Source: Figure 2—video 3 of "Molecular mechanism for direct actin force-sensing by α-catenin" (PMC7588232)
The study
The authors use purified proteins, not cells, to test whether force on actin filaments changes how the actin-binding domains (ABDs) of vinculin and α-catenin bind them. In one assay, filaments lie on myosin motors fixed to a coverslip and are imaged by TIRF microscopy. Without ATP the motors hold filaments in rigor; with ATP they are active. The main assay mixes myosin V (plus-end directed) and myosin VI (minus-end directed), so that they can pull against each other.

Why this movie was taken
It is a single-motor control, with myosin V only and wild-type human vinculin ABD (2 µM in the assay). Left: rhodamine-labelled actin. Right: Halo-tagged vinculin ABD labelled with JF-646 (label VincABD). Top: without ATP. Bottom: with ATP (100 µM in the methods). In this assay the two conditions are recorded one after the other in the same chamber. Images every 2 s; the printed clock runs 0 to 100 s. Scale bar 20 µm. The motor is named in the caption, not in the frames.

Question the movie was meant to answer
With only myosin V present, how do the actin filaments and the vinculin ABD signal on them compare without and with ATP?

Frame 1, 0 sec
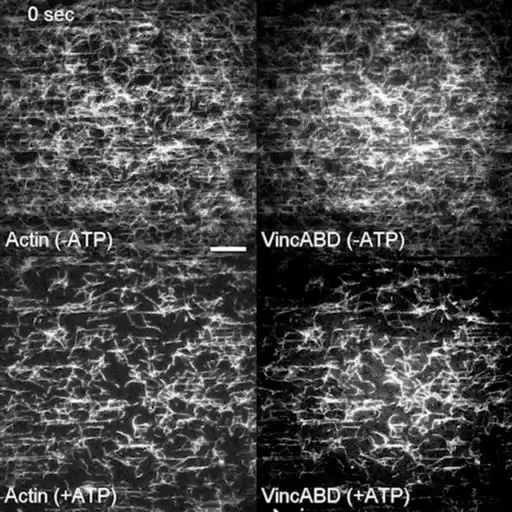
Myosin V anchored to the coverslip holds actin filaments while the actin-binding domain of vinculin (VincABD) binds along their sides. Without ATP, the motor heads stay locked to actin in rigor. With ATP they cycle and step toward the plus end, so in gliding assays a filament slides with its minus end leading. Because every motor pulls a given filament the same way, this control should move actin without the sustained tug-of-war that myosin VI adds, although drag, stuck motors or crosslinks could still load filaments locally.

In rigor, the filaments form a dense, nearly continuous mesh, and VincABD already decorates it, so binding does not require motor activity. In ATP, actin lies in a sparser network of short segments, thick strands and star-shaped junctions separated by bare gaps, and VincABD follows the same structures. ATP had probably acted before clock 0, with motors sliding filaments together or letting some detach. Vinculin's tail is known to bundle actin, so VincABD may help hold these clusters together.

One frame cannot show gliding. VincABD's stronger central signal partly reflects uneven illumination, and overlapping filaments brighten both channels, so bright strands alone do not mean more VincABD per filament.

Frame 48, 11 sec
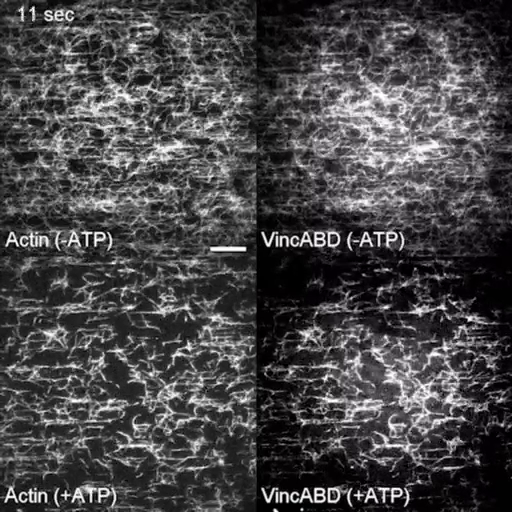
Myosin V does not glide the actin network as a whole over these 11 seconds, even with ATP. The star-shaped junction, the hooked filament and the long strands keep their places and shapes. Only short pieces change: roughly 2% of the bright filament area goes dark and 1% lights up anew, scattered across the network. Myosin V steps at up to about 0.5 µm per second when unloaded (PMC7211485) and alone glides actin in a related assay (PMC11343212), so unhindered filaments should have moved a few micrometres, enough to see here. Most are therefore probably held by crosslinks, entanglement or inactive motors. Where differently oriented filaments are joined, myosin V alone could pull them against one another, although no pulling is visible here.

The rigor mesh stays put and loses and gains no such pieces, as locked heads would predict. VincABD keeps decorating the same filaments in both conditions, with no clear gain or loss. That steady signal could still hide molecules exchanging on and off actin.

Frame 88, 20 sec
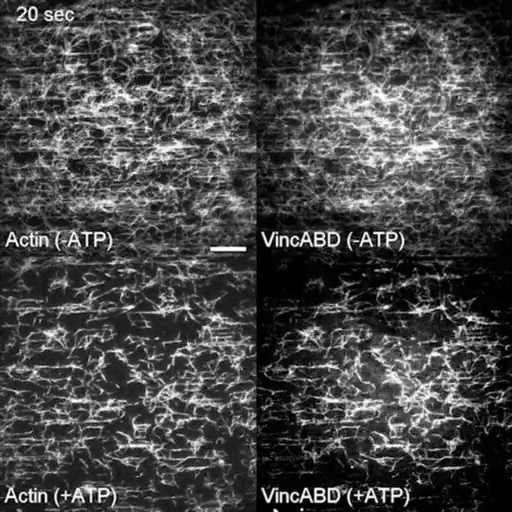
Active myosin V leaves most of the ATP network anchored while a few filament segments shift or vanish. The thin strand in the gap below the long upper bundle loses its free end between about 11 and 14 s, and short strands beside the central gap disappear. The hooked filament keeps its rounded arch, and the star-shaped junction and the long strands hold their places. This suggests that motors pull or release segments that are free at one end, while crosslinks, entanglement or inactive motors probably hold the rest. A loose end swinging in solution or lifting out of the thin TIRF layer could look the same, so this is not clear directed gliding.

VincABD disappears together with actin at these spots, so it stays associated with the segments, without obvious extra brightening where they change. The rigor mesh shows no comparable rearrangement and keeps its decoration. That fits the local changes depending on ATP, through motor cycling or through heads letting go of loose segments.

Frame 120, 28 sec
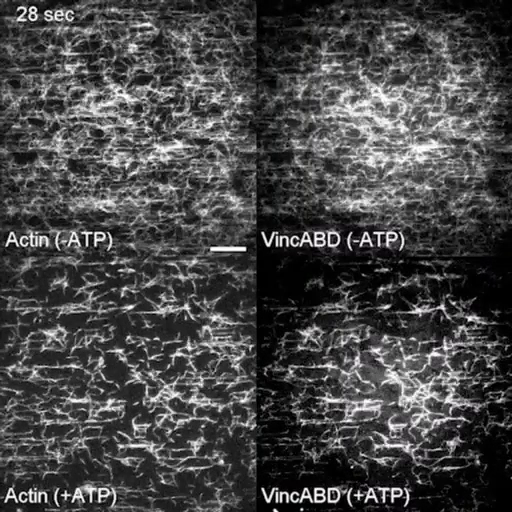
Myosin V keeps remodelling the ATP network piece by piece, at about the same slow pace as before. From about 22 s, the strand leaving the dense central knot reaches farther into the central gap, until its tip nearly meets a loose strand on the far side. Beneath the long upper bundle, the remains of the shortened strand change shape again and stay faint. The star-shaped junction, the hook and the long strands hold their places. Motors acting on poorly anchored filaments could slide a strand into the gap. A free end settling into the TIRF layer would look the same, so neither gliding nor severing is established.

VincABD marks the lengthened strand as actin does, with no distinct brightening where strands move. It therefore remains associated with actin, but shows no clear load-dependent enrichment.

The rigor mesh keeps its layout and decoration. At the very end of the interval texture sharpens abruptly in all four panels, including rigor, so sudden changes at that moment come from video compression.

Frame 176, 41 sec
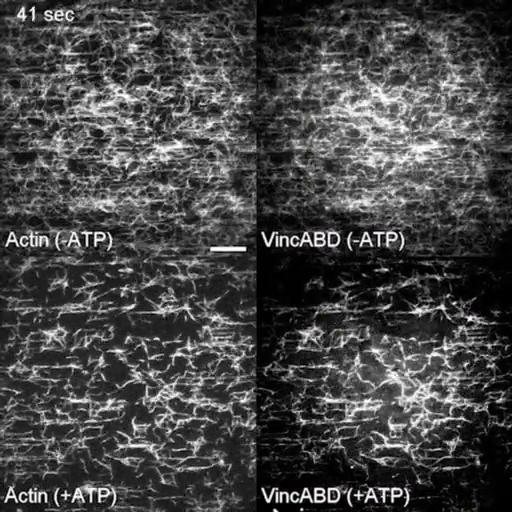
Myosin V continues to rearrange small parts of the ATP network without gliding it as a whole or drawing it into one contracted cluster. At about 31–33 s the hook above the box-like loop loses its curled tip, and most of what remained of the strand beneath the long upper bundle disappears. The strand from the dense knot meets the loose strand across the central gap at a sharp angle, and the contact looks intermittent. The star-shaped junction, the box-like loop, the ladder-like mesh beside the knot and the long upper bundle keep their places. Loosely held ends could be tugged away by motors, detach, or swing out of the TIRF layer, so ATP-driven stepping is a possible rather than a proven cause.

VincABD dims with actin at the lost tip and strand and stays on the persistent strands, with no brightening where segments shift. Active myosin V therefore neither visibly strips VincABD from actin nor clearly recruits more. The diffuse VincABD signal between central filaments probably includes unbound or surface-stuck protein, so it should not be counted as actin binding. The rigor mesh and its decoration remain essentially unchanged.

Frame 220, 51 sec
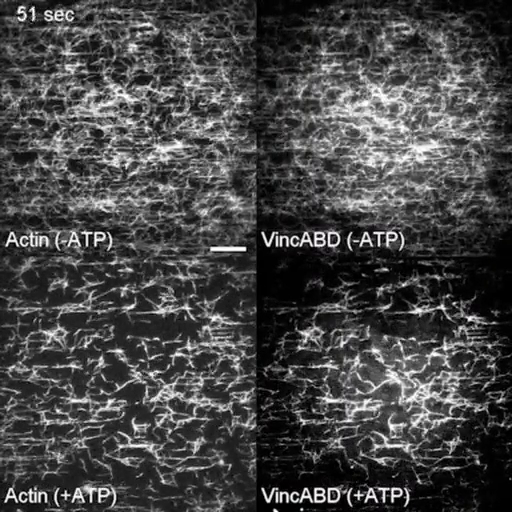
Myosin V still makes only local adjustments, and most of the ATP network stays in place. The clearest change is in the central gap: between about 45 and 51 s the strand from the dense knot becomes joined to a new segment beyond its tip, forming one long, smooth curve across the gap with the loose strand branching from it. The hook above the box-like loop remains short, while the star-shaped junction and long strands stay in place. Motors may be sliding or straightening a filament pinned by its neighbours, although thermal bending or a segment settling into the TIRF layer would look similar.

Myosin V is known to spend most of its ATP cycle strongly bound to actin, so attached heads could themselves help hold a crosslinked network while still cycling. Near-stasis therefore does not mean the motors are inactive or the filaments unloaded.

VincABD brightens along the new segment in step with actin, as expected if it decorates whatever filament arrives there, and its pattern elsewhere shows no progressive accumulation or loss. The rigor network and its decoration show no clear change.

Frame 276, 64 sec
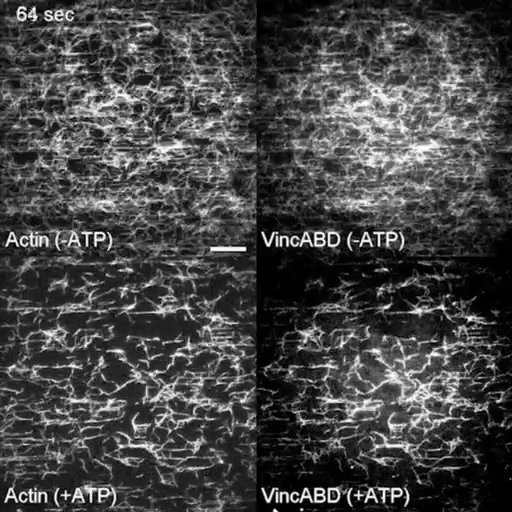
Myosin V still changes the ATP network only in small places, at much the same pace as before. The hook above the box-like loop regains a tip at about 53 s, now leaning outward rather than curling over. Between the central junction and the dense knot, short, separate segments give way to a more continuous diagonal connection, and the small cluster on the long upper bundle rearranges into a compact, rung-like shape. The long strand across the central gap persists. A tip that disappears and later returns suggests an end moving in and out of the TIRF layer or swinging about its anchor, so free ends need not be cut or lost when they vanish. Motors may also draw loose segments against their neighbours, but no segment shows a sustained directed run.

VincABD follows the returned tip and otherwise keeps its pattern, with no brightening confined to the rearranged strands. With VincABD free in solution, this steadiness probably reflects binding balanced by release, though whole-filament brightness cannot show that exchange. The rigor mesh keeps its layout and decoration; its slight softening affects both channels and is probably compression rather than loss of protein.

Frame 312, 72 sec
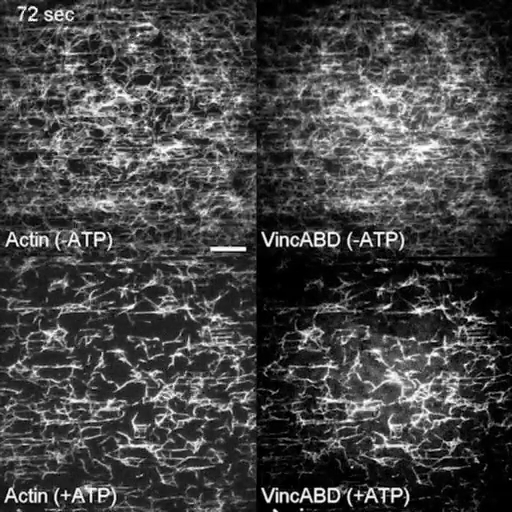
Myosin V still does not glide or contract the ATP network, but the long strand across the central gap proves short-lived. Its far end, joined on since the late forties, fades and is gone by about 72 s, leaving the part attached to the dense knot in contact with the loose strand above it. By contrast, the diagonal connection between the central junction and the knot, the rung-like cluster on the long upper bundle and the hook all persist. Some contacts are therefore probably held by crosslinks, while others are weak enough for motor stepping, thermal motion or movement out of the TIRF layer to undo them. A segment that joins and leaves within about 25 s, without net progress in one direction, makes fluctuation at least as likely as steady pulling.

VincABD fades with actin on the lost end and keeps marking the star-shaped junction and long strands, with no added signal where contacts change. The rigor mesh and its decoration stay unchanged, consistent with locked motor heads.

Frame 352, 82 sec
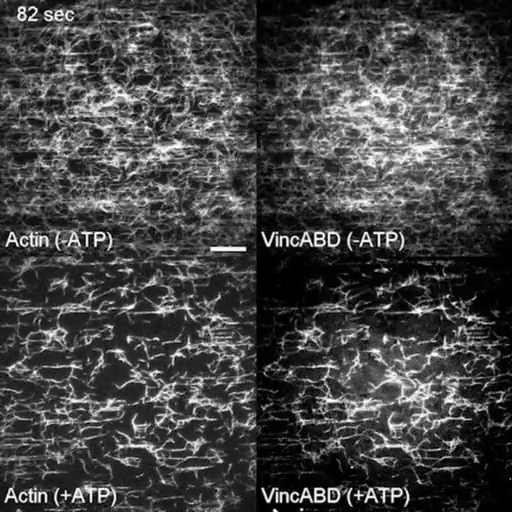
Myosin V still leaves most of the ATP network in place, but one strand is lost at its centre. The loose strand on the far side of the central gap fades from about 77 s and is gone by 82 s, so the strand from the dense knot now ends freely in a widened gap. The box-like loop, the hook, the star-shaped junction and the long upper bundle stay in place. Motors could have carried the strand off, or it may have detached or lifted out of the TIRF layer. Its neighbours do not recoil or move together when it goes, which suggests that little pulling was passed through it.

VincABD is lost with the actin of this strand and keeps marking the remaining ones, without brightening where the link parted. Haze persists in the gap beside the knot, where actin shows no matching filaments, so this signal does not depend on the strand that left. The rigor mesh and its decoration remain unchanged.

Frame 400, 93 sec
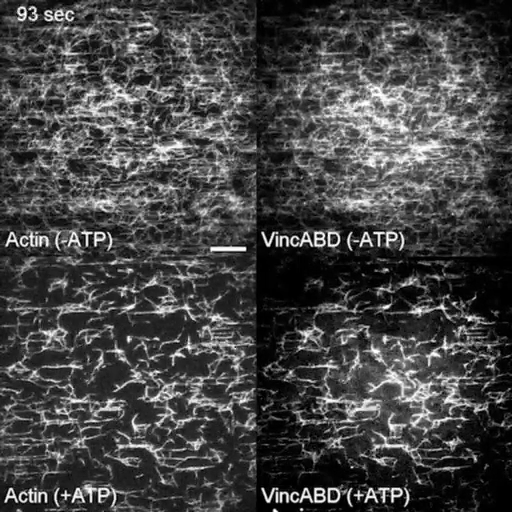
Myosin V does not glide or contract the ATP network in these 11 seconds, yet small segments keep coming and going at the earlier pace. The short segment below the central gap, beside the dense knot, disappears at about 91–93 s. A spur appears above the central junction, a thin strand returns under the long upper bundle, and the free strand beside the knot gains a forked tip. The star-shaped junction, the long bundle and the hook keep their places. Most filaments are probably still held by crosslinks, entanglement or bound motor heads, while weakly held pieces exchange with the solution or move in and out of the TIRF layer. Some may carry local load, but this movie does not measure force.

VincABD appears and disappears with the actin of these segments and otherwise keeps marking the same strands, as it does in rigor. It therefore binds in both states, and myosin V cycling causes no obvious enrichment or stripping during the recording. The lasting difference is in the actin, a dense mesh in rigor and sparser clusters with ATP. Comparing binding per filament needs VincABD-to-actin ratios on a common display scale, since scaling and filament overlap affect apparent brightness.

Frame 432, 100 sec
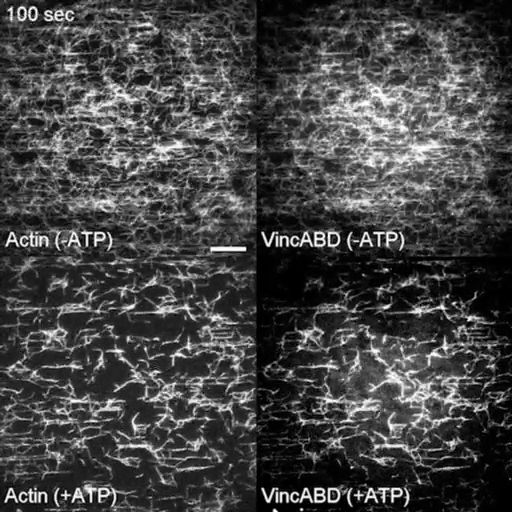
Myosin V ends the recording with the ATP network still anchored but still exchanging small pieces. About 1% of the bright filament area goes dark and 1% lights up anew in the last 7 seconds, while the rigor mesh shows no such turnover, so these changes are more than flicker. The star-shaped junction, long upper bundle and hook stay in place, as does the forked strand beside the dense knot. At saturating ATP, ADP release sets the long pauses between myosin V steps (PMC3572133), so 100 µM should probably keep the heads cycling unless ATP has run down. Restraint of the filaments, by bundling, entanglement or bound heads, is therefore a likelier cause of the lack of gliding than slow stepping, though inactive motors remain possible.

VincABD stays on the same strands as actin in both conditions. Its displayed brightness relative to actin has slipped by only a few percent since the start, slightly more with ATP than in rigor, which bleaching could explain. Myosin V alone thus gives no visible progressive recruitment while the movie runs. Any difference established when ATP was introduced, before clock 0, would be missed here.

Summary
Myosin V fixed to the coverslip binds actin filaments, while VincABD decorates their sides. Without ATP, the motor heads lock in rigor. The dense actin mesh and its VincABD decoration keep the same layout from 0 to 100 s.

With ATP, the actin is already a sparser network of short strands, bundles and star-shaped junctions at 0 s, so the largest change preceded the recording. Motors probably slid or released filaments when ATP was added. During the movie small pieces turn over slowly and steadily: about 12% of the bright filament area has gone dark by 100 s and about 7% is new, against under 1% in rigor. The strand below the long upper bundle is mostly lost by 33 s. In the central gap, a strand from the dense knot lengthens, joins another segment at 45–51 s and loses it again by 72 s, and the loose strand beside it vanishes at 77–82 s. A hook loses its tip at about 32 s and regains one at 53 s. Motor stepping, thermal motion or movement out of the TIRF layer could do this. The star-shaped junction and long bundles persist throughout, without network-wide gliding or contraction.

VincABD appears and disappears with actin throughout. Crosslinking, entanglement or bound motors probably restrain most filaments.

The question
The movie answers partly. VincABD decorates actin both without and with ATP, so its binding needs no motor cycling. Actin is a dense, static mesh in rigor and a sparser, slowly rearranging network with ATP. As displayed, background-corrected VincABD brightness on filaments is about 0.8 of actin brightness in both conditions. Over 100 s it falls from 0.79 to 0.78 in rigor and from 0.82 to 0.77 with ATP, small declines that bleaching could explain. Strands that move or part show no selective brightening. Myosin V alone therefore causes no obvious recruitment or stripping during recording. The comparison between conditions assumes that both panels share one display scale, which the movie does not state, so it needs the raw intensities. Filament load was not measured.

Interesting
1. The ATP network barely glides, and VincABD bundling is probably not the main reason. In the companion movie with myosin V and α-catenin ABD, which shows little filament decoration with ATP, actin moves even less (about 4% of filament area lost in 100 s). With myosin VI and VincABD, about 30% is lost and a similar amount gained. VincABD thus seems neither needed nor enough for the standstill, and the myosin V surface, with many bound or inactive heads, becomes the likelier cause. Chambers and motor densities may differ, so my confidence is moderate. Test: titrate myosin V with and without VincABD, tracking sparse filaments.

2. Turnover runs at a nearly constant pace, with losses usually exceeding gains, and at least one vanished tip returns. Weakly held ends may keep leaving and re-entering the TIRF layer while some detach for good. The steady pace is fairly certain, the cause is not. Test: image TIRF and epifluorescence together, vary illumination, and add an ATP-regenerating system.

3. VincABD forms a haze in central gaps of the ATP network, where actin shows no matching filaments. Across the field the haze follows the same broad pattern as the α-catenin ABD background in the companion movie (correlation 0.9), so brighter central illumination of free or surface-stuck protein is the likeliest source. Protein bound to actin too faint to see is not excluded. Test: image VincABD without actin, use an actin-binding mutant, and bleach the gaps to measure exchange.

